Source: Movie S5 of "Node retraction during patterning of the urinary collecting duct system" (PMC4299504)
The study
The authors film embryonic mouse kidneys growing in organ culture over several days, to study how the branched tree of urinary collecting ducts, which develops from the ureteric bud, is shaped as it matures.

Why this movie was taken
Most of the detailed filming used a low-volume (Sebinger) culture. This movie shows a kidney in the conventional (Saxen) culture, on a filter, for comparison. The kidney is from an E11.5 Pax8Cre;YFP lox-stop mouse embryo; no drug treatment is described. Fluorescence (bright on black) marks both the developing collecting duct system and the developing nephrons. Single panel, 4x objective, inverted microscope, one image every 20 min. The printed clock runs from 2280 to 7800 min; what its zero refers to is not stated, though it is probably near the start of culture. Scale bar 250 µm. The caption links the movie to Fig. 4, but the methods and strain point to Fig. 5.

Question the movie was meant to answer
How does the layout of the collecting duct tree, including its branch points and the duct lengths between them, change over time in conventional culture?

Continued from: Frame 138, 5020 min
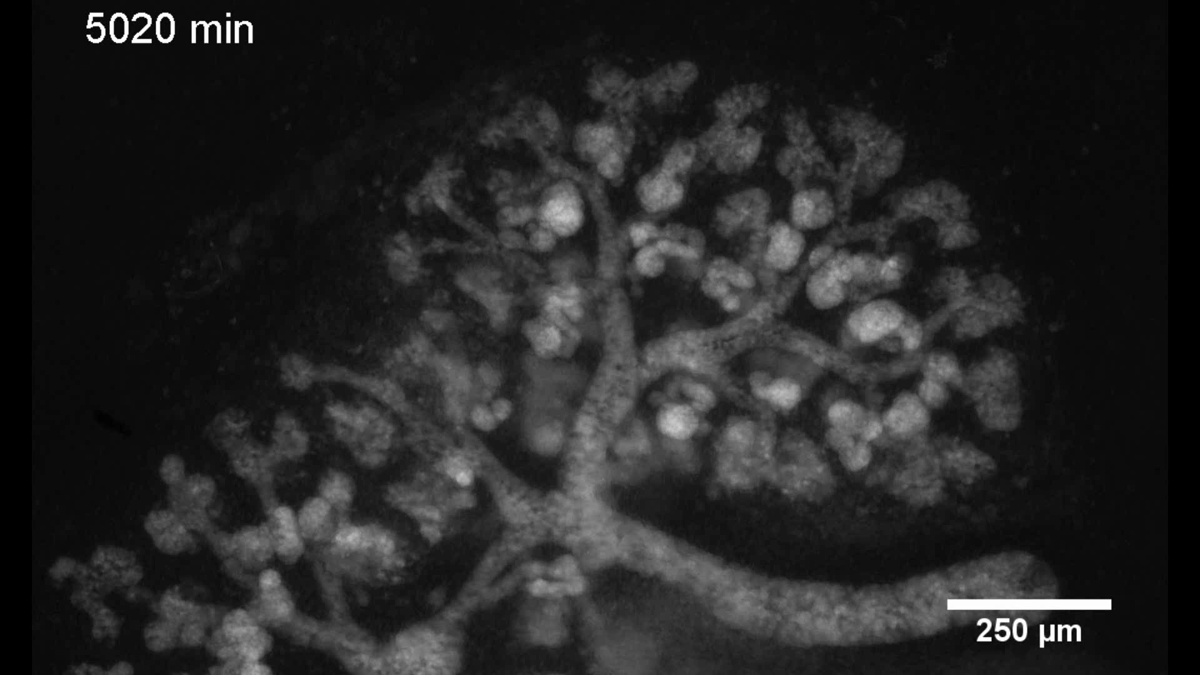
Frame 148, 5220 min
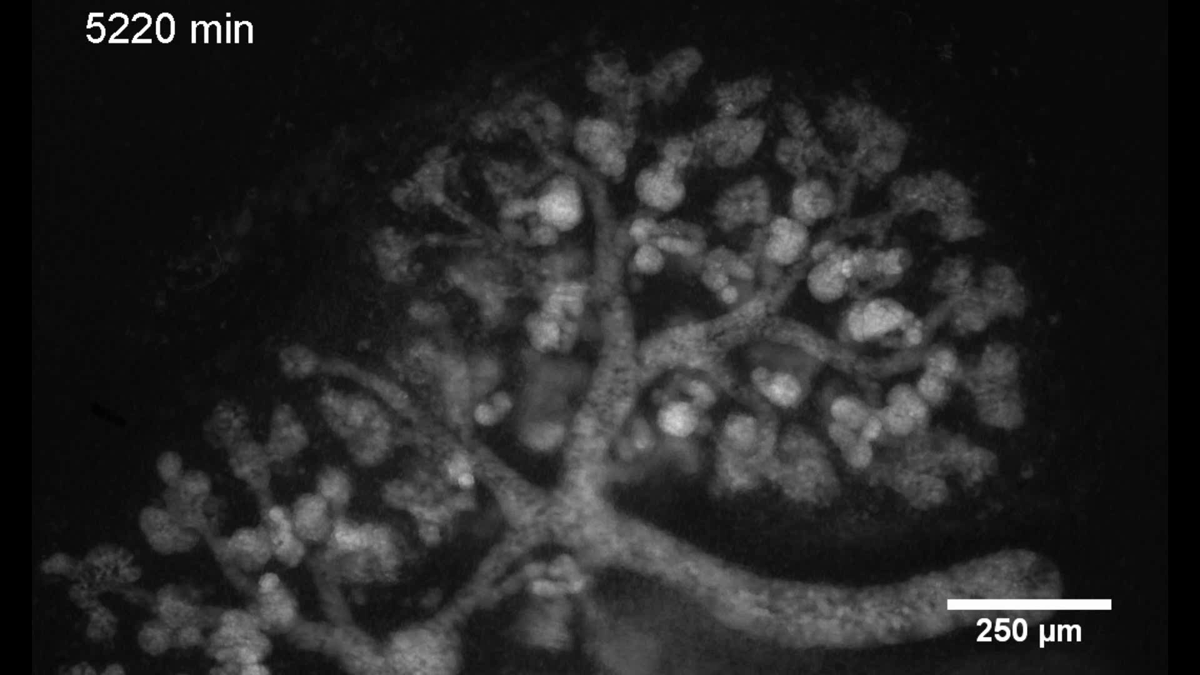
The kidney keeps expanding outward while its nephrons refine their folds, and the inner duct framework holds. In just over three hours, the two lobes of the recently forked uppermost tip move about 15–20 µm away from the trunk. Nephrons behind them shift roughly 5–15 µm the same way, while the fork between trunk and side duct barely moves. This graded displacement fits lengthening of outer ducts plus general growth or spreading of the tissue, rather than tip advance alone.

The small nephron beside the upper trunk gradually changes from a curved band into two nearly parallel limbs separated by a slit, above a rounded lobe. This fits a body progressing toward an S-shape, though overlap remains possible. Just above it, a body becomes rounder on a narrower neck, consistent with continued epithelial compaction.

The side duct's dark line becomes less distinct, so it remains weak evidence for a lumen. The main inner forks show no measurable approach or merging.

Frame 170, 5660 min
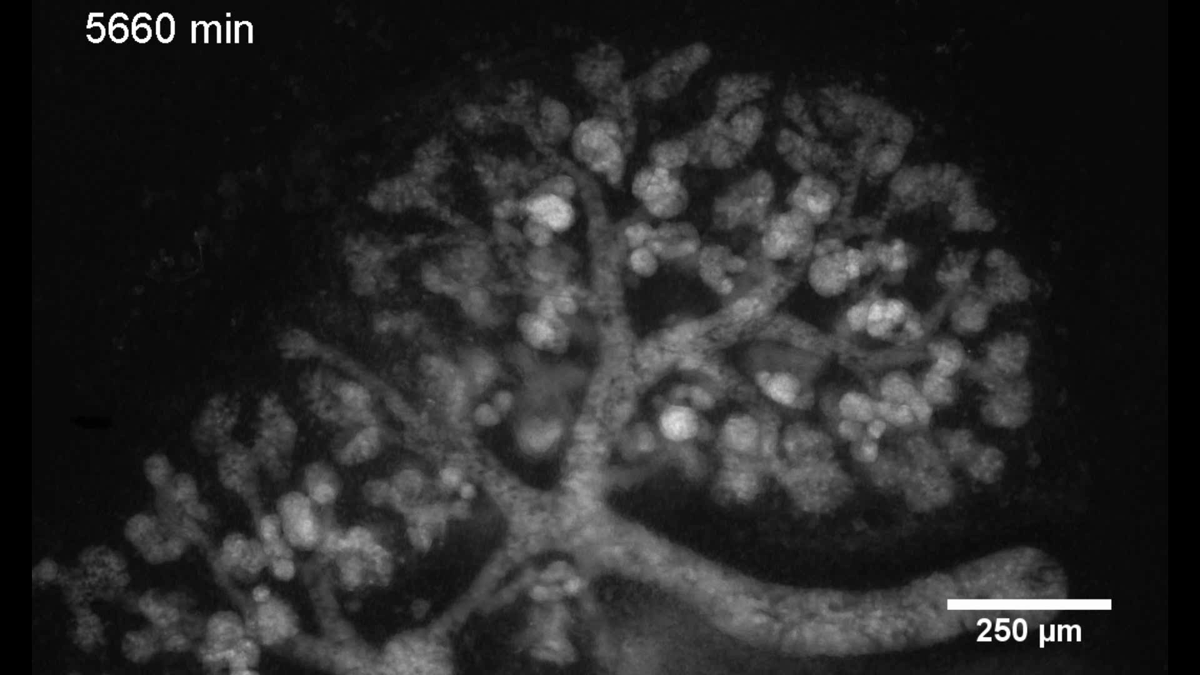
The kidney keeps splitting its outer tips and subdividing nephrons over about seven hours. On the ureter-side flank, the blocky tip gradually resolves into two rounded lobes, and the lobed tip above it separates further. Both fit continuing tip bifurcation, though sharper focus helps reveal the divisions.

On the flank away from the ureter, the long, unbranched duct's end shifts roughly 25–40 µm outward, while its once bulbous tip becomes small and blunt. It may be receiving little GDNF from mesenchyme and losing tip character, but tilting out of focus could also shrink it. Nearby paired tips enlarge, so growth differs locally.

Nephrons near these tips change clearly. The body beneath the long duct gains a dark cleft between two lobes, consistent with folding, while a neighbour becomes a smooth, sharply bounded oval. Above the side duct, the folded oval becomes a cluster of lobes.

The lower trunk and side duct do not measurably shorten. A narrow branch on the trunk's other side now leaves it roughly 40 µm above the side duct, against about 60 µm before. That could be one fork starting to slide toward the other, but nephrons partly cover the join.

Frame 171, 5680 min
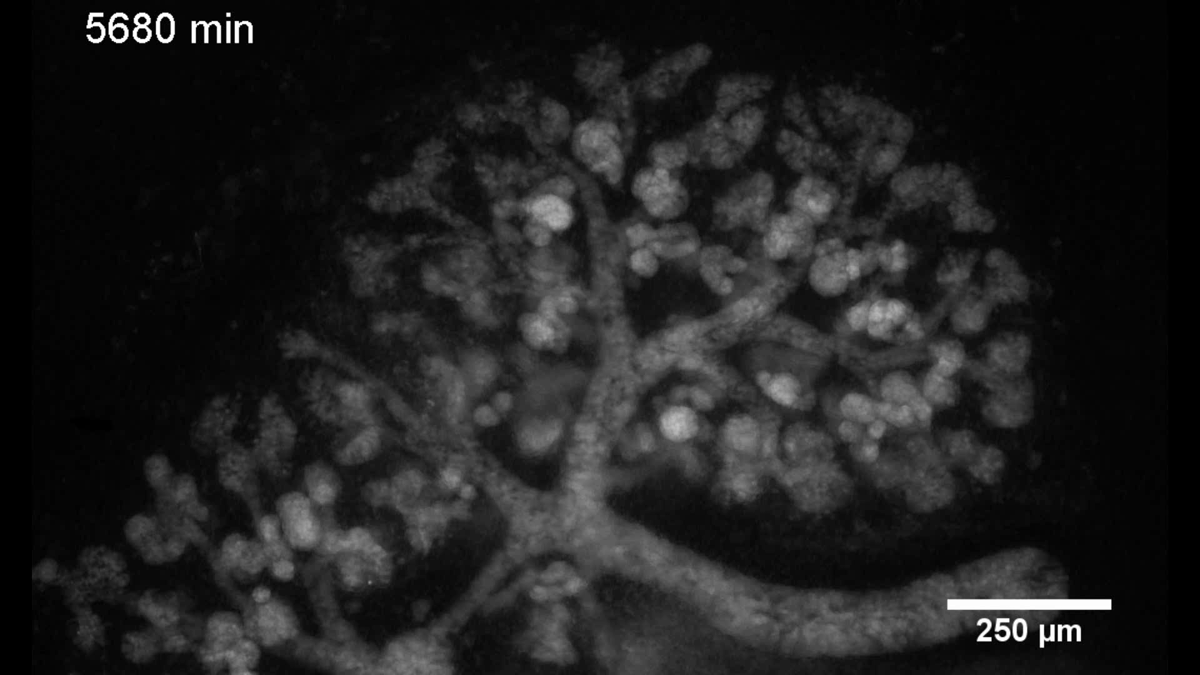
The kidney makes no measurable change to its tree or nephrons in these 20 minutes, as expected when forks and folds take hours to form. The two rounded lobes on the ureter-side flank remain separate, and the long, unbranched duct on the other flank keeps its small, blunt end. That end is therefore not a single-frame flicker, though a lasting tilt out of focus could still explain it as well as lost tip character.

The nephron beside the upper trunk keeps its two parallel limbs and the slit between them, which fits a stable epithelial fold, although overlap would look equally steady. The main inner forks stay separate, and the ducts between them do not shorten.

Ducts, nephrons and the surrounding haze all dim together, which points to illumination or exposure. Loss of YFP-expressing cells would not be expected to affect all these tissues at once.

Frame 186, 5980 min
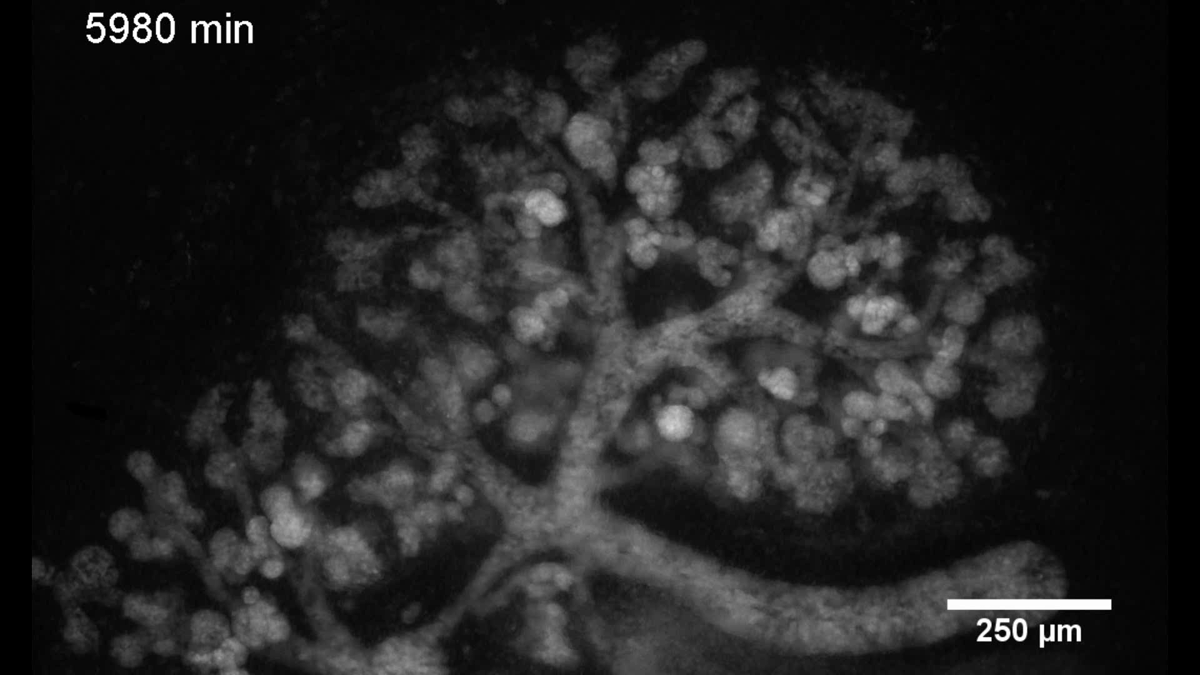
The kidney spreads outward and folds its nephrons further over five hours, while two of its inner forks draw closer. A narrow branch on the far side of the upper trunk from the side duct becomes clear, now leaving it only about 20 µm above the side duct, roughly half the earlier distance. The fork may be sliding down the trunk, although nephrons moving off the join also expose it. The lower trunk does not shorten; at roughly 270 µm it is slightly longer.

Outer lobes above the presumed ureter advance roughly 5–15 µm, although nephrons around the upper trunk move about 10 µm the other way. Tips on the opposite lower flank reach perhaps 20–30 µm farther. Because the main fork near the ureter barely moves, uneven tissue growth or spreading explains this better than simple drift. Near the ureter, a crowded tip cluster separates into rounder lobes, consistent with continued proliferation and branching.

The nephron beside the upper trunk gradually loses its neat two-limbed outline; its slit narrows and several lobes gather next to the duct. Further bending is likely, but a tilt could also close the slit.

The long unbranched duct now ends in a rounder knob while its shaft blurs, weakening the earlier suggestion of lost tip character and favouring tilt or focus.

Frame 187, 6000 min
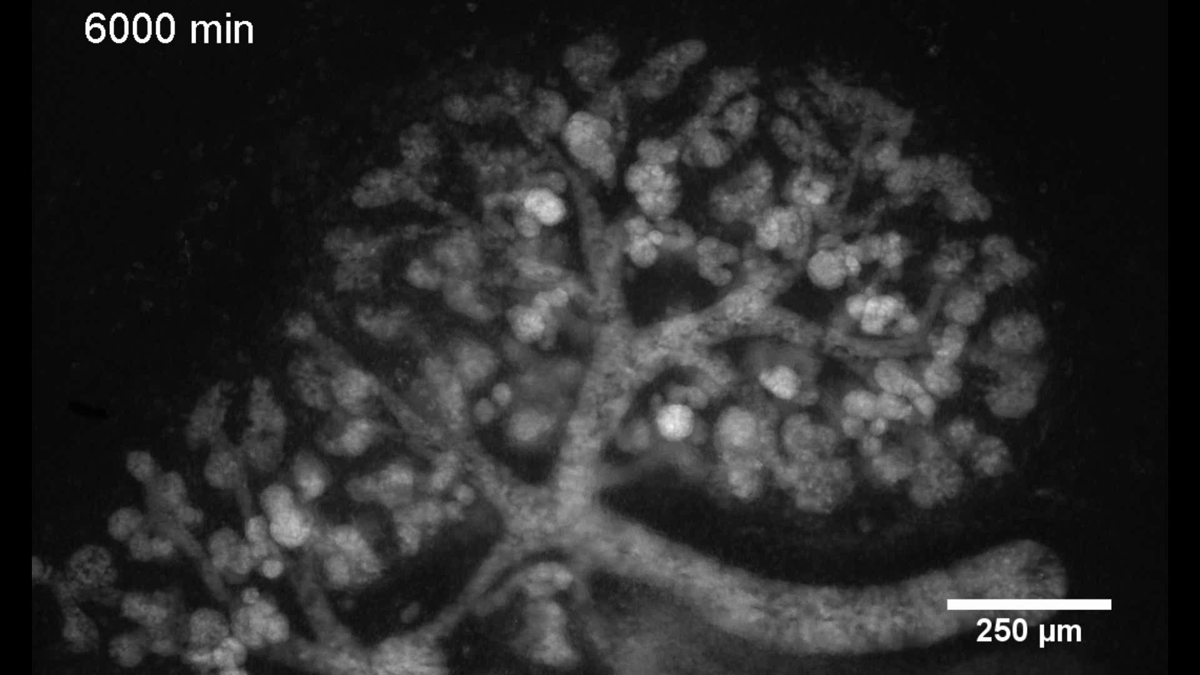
The kidney makes no measurable change to its tree or nephrons in these 20 minutes, as expected when tip growth and nephron folding take hours. The trunk, the side duct and their forks keep their positions, and the ducts between them neither shorten nor merge, so any remodelling of the inner framework must be slower than this interval can show.

The nephrons also hold their shapes. The lobes gathered beside the upper trunk stay crowded together, and the round body beneath the side duct keeps its smooth, sharp outline. The recent loss of the two-limbed form is therefore not a single-frame flicker, although a lasting tilt or overlap could still explain it as well as further folding.

Ducts, nephrons and the surrounding haze brighten together, which points to illumination or exposure rather than newly recombined, YFP-expressing cells.

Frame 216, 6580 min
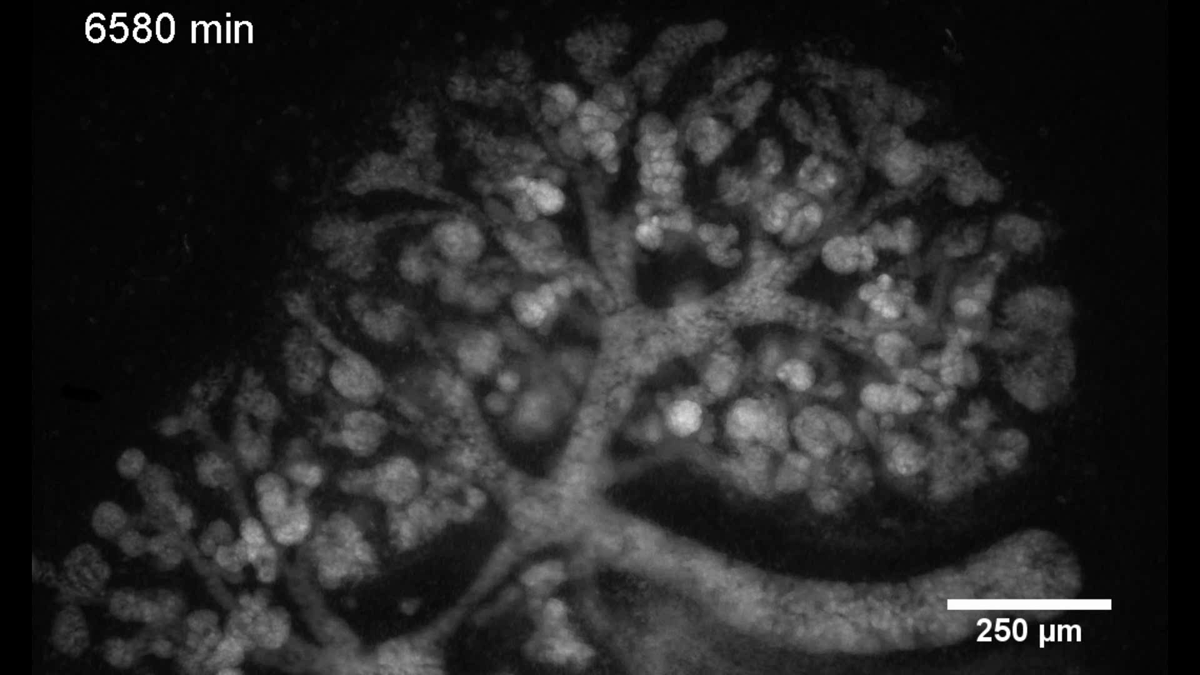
Over nearly ten hours the kidney begins visibly reshaping its inner tree while its nephrons become more complex. The narrow branch opposite the side duct comes level with it by about 6220 min and stays level, so two forks on the trunk now nearly coincide. The first fork on the duct leaving the ureter-end junction away from the ureter also moves toward that junction, from roughly 155 to 120 µm, and its daughter ducts run closer together. Both fit branch points sliding down their parent ducts, turning a Y toward a V, though overlap makes the second distance rough. The lower trunk instead lengthens from about 270 to 300 µm, so segments change in opposite directions. Cell rearrangement or uneven growth could drive this; the label shows neither.

The body above the upper trunk's open space gradually lengthens by roughly 30–40 µm into a column of lobes, which fits tubules extending and bending, though neighbours sliding apart could add to it. The smooth body near the trunk's top becomes a lobed cluster. Above the outer side duct, one mass splits into two and another becomes paired ovals, consistent with folding past simple vesicles.

The twin-lobed tip beyond the side duct broadens and reaches perhaps 30–40 µm farther out, although inner tissue shares 10–20 µm of that. The side duct's far fork opens into a clearer Y as nephrons move off it.

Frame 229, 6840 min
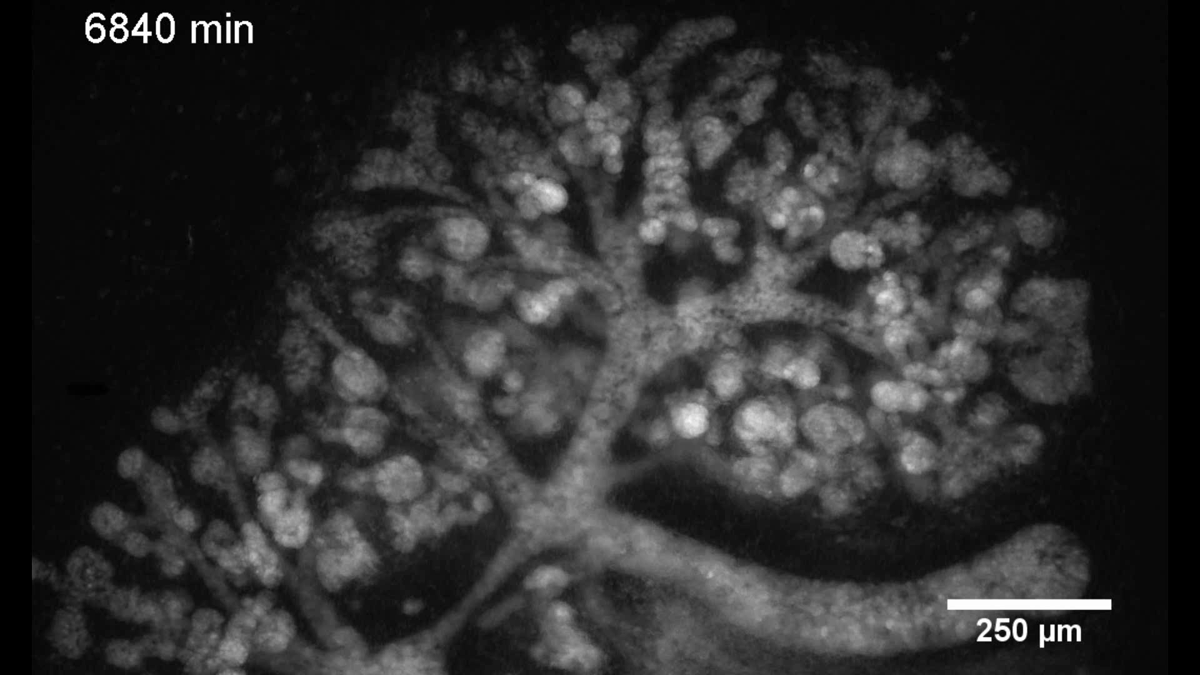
The kidney continues remodelling its inner tree over these four hours as its nephrons are refined. The lower trunk lengthens by roughly 15–20 µm, to almost 320 µm. On the duct leaving the ureter-end junction away from the ureter, the first fork moves perhaps another 10–15 µm toward that junction, and its daughter ducts lie nearly parallel. This continues the Y-to-V change, although these ducts overlap and the step is near the measurement limit. The narrow branch opposite the side duct stays level with it, so that arrangement is not a flicker.

The round nephron body above the outer side duct shows a sharper notch between it and the small, bead-like lobes at its end. Under that duct, one body stretches into a short row of lobes. Both fit a tubule extending and bending from a rounder part, though overlap could mimic this.

The twin-lobed tip advances roughly 15–20 µm and becomes blockier, but nearby nephrons shift about 10 µm the same way. Nephrons on the opposite flank barely move, so uneven growth or spreading probably adds to tip growth.

Dark dashes gradually sharpen along the side duct's outer limb, reviving the possibility of a narrow lumen. Similar specks in the trunk make focus or unlabelled cells equally plausible.

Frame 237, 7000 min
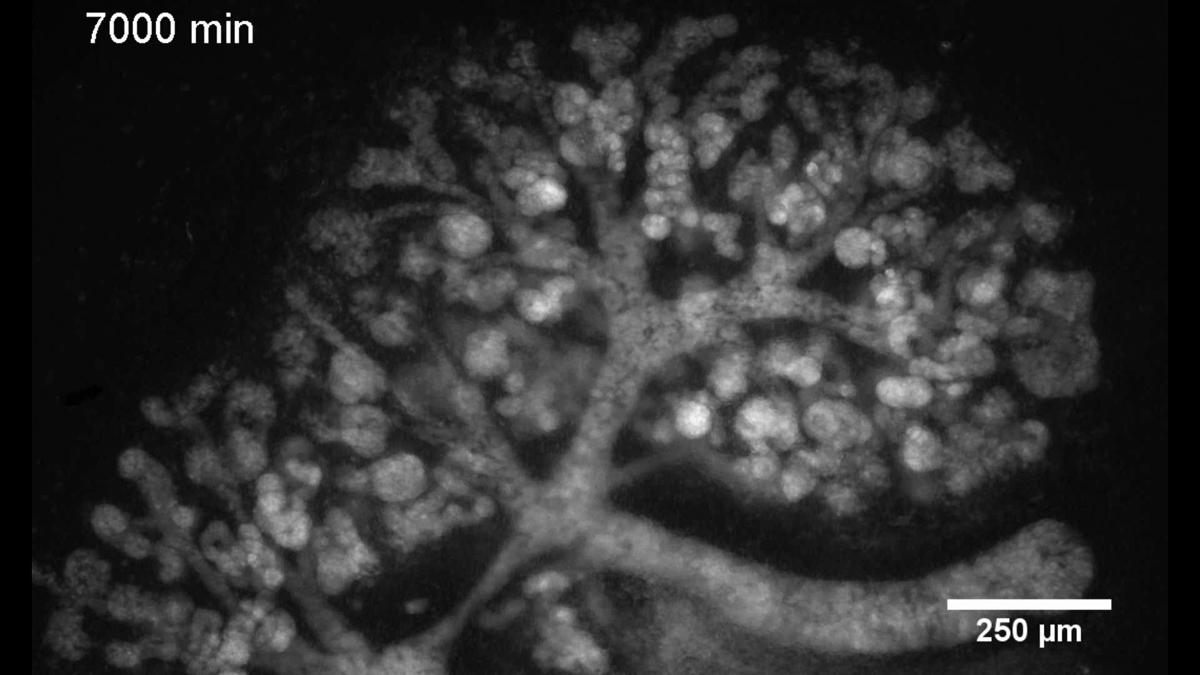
The kidney makes only small changes over these 160 minutes, mostly at its edge. The twin-lobed tip beyond the side duct shifts roughly 10–15 µm outward, but nearby nephrons and the tip below it move about 5–10 µm in a similar direction, so its own advance is at most a few micrometres. Its notch deepens and its lower lobe rounds up, consistent with proliferating lobes separating, though a slight tilt could contribute.

The paired ovals below the outer side duct close their gap into a smoother, elongated body. Folding or rotation of one tubule could produce this, as could two neighbours overlapping. On the far flank, one labelled body gains a looped outline around a dark centre, which may be a bending nephron, but sharper focus there weakens the case.

The notched body keeps its bead-like lobes. The main forks stay separate, the side duct and lower trunk show no measurable shortening, and the dark dashes persist without joining into a clear lumen.

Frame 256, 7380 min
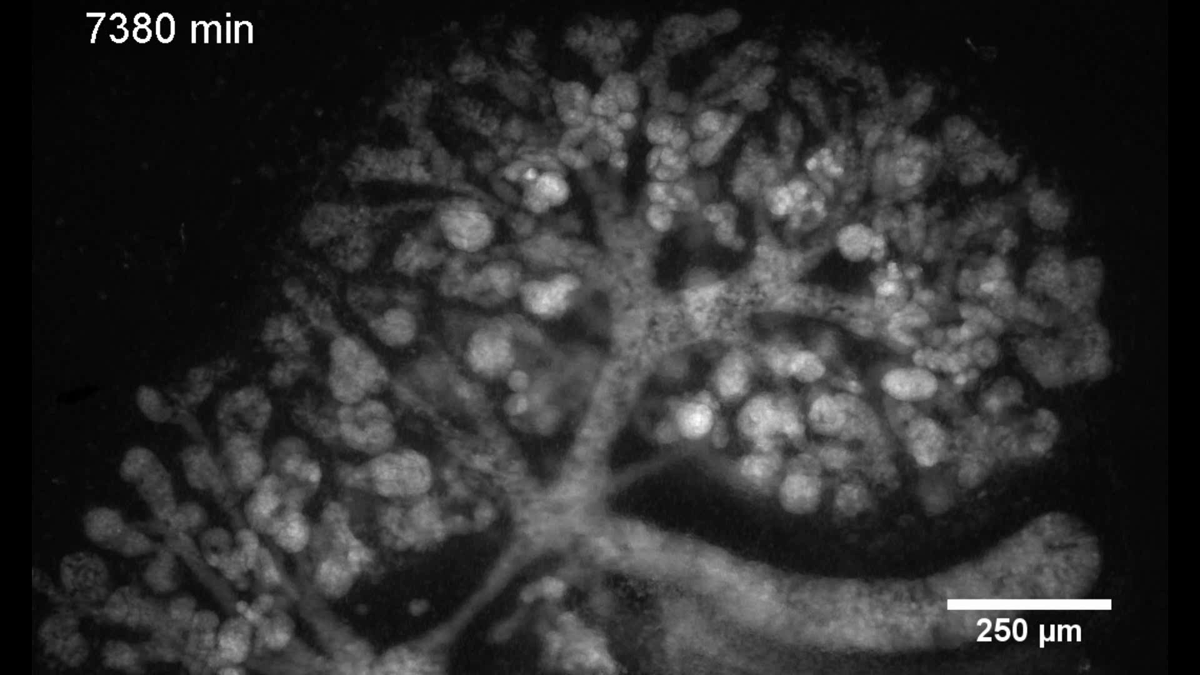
The kidney keeps drawing out its nephrons and reshaping its inner tree over these six hours. The lower trunk lengthens by about 25 µm, to roughly 350 µm, so the junctions at its ends move apart. Beside its lower end the opposite happens: the first fork on the duct running away from the ureter comes about 20 µm nearer the ureter-end junction, and the daughter ducts reach that junction as a nearly parallel bundle. The bridge between the two forks there also narrows. Together these fit short segments being absorbed while the trunk grows, although overlap limits the precision.

Below the outer side duct, the smooth elongated body gradually draws out a curved limb on its outer side. Just above it, the row of lobes becomes more beaded, and one lobe shows a ring around a dark centre. Both fit tubules extending and bending, with the ring perhaps a tubule seen end-on around a lumen, although overlap could mimic either. Across the tree, a round body widens into an oval, and nearby club-shaped tips gain cleaner outlines, partly through sharper focus.

The twin-lobed tip shifts roughly 15–20 µm and its notch deepens, consistent with lobe separation; neighbouring nephrons share about 10 µm of that shift. Dark specks persist in the side duct, but still form no continuous lumen.

